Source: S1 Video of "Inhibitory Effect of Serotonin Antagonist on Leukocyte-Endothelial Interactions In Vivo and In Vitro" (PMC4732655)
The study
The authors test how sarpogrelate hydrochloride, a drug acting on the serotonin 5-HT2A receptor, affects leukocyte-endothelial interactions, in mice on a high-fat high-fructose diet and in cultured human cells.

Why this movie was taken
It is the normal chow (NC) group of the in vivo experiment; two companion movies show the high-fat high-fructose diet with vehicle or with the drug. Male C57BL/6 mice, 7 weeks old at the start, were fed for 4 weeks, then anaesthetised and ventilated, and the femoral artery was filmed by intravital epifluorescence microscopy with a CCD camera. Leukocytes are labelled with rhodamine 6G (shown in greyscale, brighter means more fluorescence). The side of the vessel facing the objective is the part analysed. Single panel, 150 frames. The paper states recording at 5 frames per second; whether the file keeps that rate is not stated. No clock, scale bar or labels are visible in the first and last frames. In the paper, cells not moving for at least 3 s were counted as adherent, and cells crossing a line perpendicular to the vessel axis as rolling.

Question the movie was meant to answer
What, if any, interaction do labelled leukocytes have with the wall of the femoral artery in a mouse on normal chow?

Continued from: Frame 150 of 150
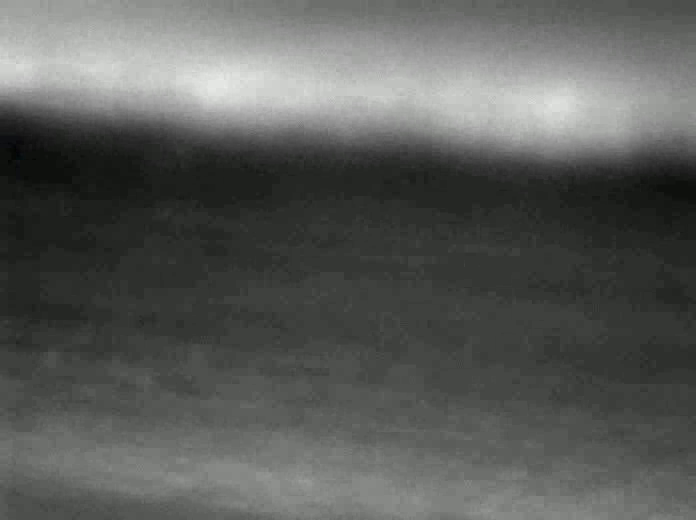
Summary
In vessels generally, endothelial selectins capture and roll leukocytes, and chemokine-activated integrins then arrest them on ICAM-1 or VCAM-1. Arterial shear opposes each step, so quiescent endothelium catches few cells. Over about 30 s (150 frames, if 5 frames per second holds), this chow-fed femoral artery showed no clear capture, rolling or release. Three rhodamine-bright cells, most likely leukocytes, crossed as axial streaks at frames 44 (about 9 s), 87 (about 17 s) and 140 (about 28 s). Each was seen in one frame only and left no arrested cell. Weaker streaks, such as frames 74, 95, 99 and 131, may be further free-flowing cells. Of the faint specks present at frame 1, one beside the dimmer flank stayed to the end, and a point nearer the brighter flank was recognisable at its site for much of the movie. The outermost pair faded together with a third point by about frame 20 and did not return, probably because that part of the wall left focus. The lasting features rode with the wall, which moved probably with ventilation or the pulse. They are firmly attached, but more likely stained wall cells than integrin-arrested leukocytes.

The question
In this normal-chow artery, labelled leukocytes show little or no visible interaction with the facing wall. The movie answers this partly. Frames 44, 87 and 140 show probable leukocytes passing too fast for rolling, and frames 123 to 142, about 3.8 s, show no newly arrested cell outlasting the 3 s criterion. The lasting speck and point meet that criterion for immobility, but their identity is unknown, so a strict count could be zero or a few adherent cells. The companion movie of a vehicle-treated mouse on the high-fat high-fructose diet shows what interacting cells look like: compact, mostly rounded spots that stand out far more from their surroundings, some staying at one site and others changing from frame to frame. Nothing like them appears here. In earlier femoral artery work, wild-type mice likewise had no adherent leukocytes, whereas ApoE-null mice did (PMC3591208). Defocus could hide dim contacts, and one animal per group cannot establish an effect of diet or sarpogrelate.

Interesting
First, a few fixed features survive arterial shear throughout. They are about as large as the leukocytes in the diet movie but much fainter relative to their surroundings, so size does not identify them and dimness favours rhodamine-loaded endothelial or other wall cells. I am moderately confident in wall cells; labelling CD45, CD41 and CD31 in vivo would separate them from leukocytes and platelets.

Second, signal over the artery's dark band roughly doubles by the end, and the dimmer flank rises by about half, while the brightest tissue rises by only about a tenth. Mitochondria in wall cells may still be taking up rhodamine 6G, which would make dim leukocytes harder to detect later. My confidence is low, because haze, focus, illumination or camera gain could do the same. Fixed exposure, a focus reference and longer recording after dye injection would test it.

Third, two of the three clearest streaks follow the axis in the dimmer flank, possibly because passing red cells push leukocytes toward the wall. Simulations of small channels at arteriolar shear support that, yet find that leukocytes rarely come close enough to touch the wall (PMC4208634), so a near-wall path need not mean contact. Confidence is low: there are few events, the artery is far larger, and focus favours some depths. Faster confocal imaging with labelled leukocytes and plasma would map their positions across the lumen.

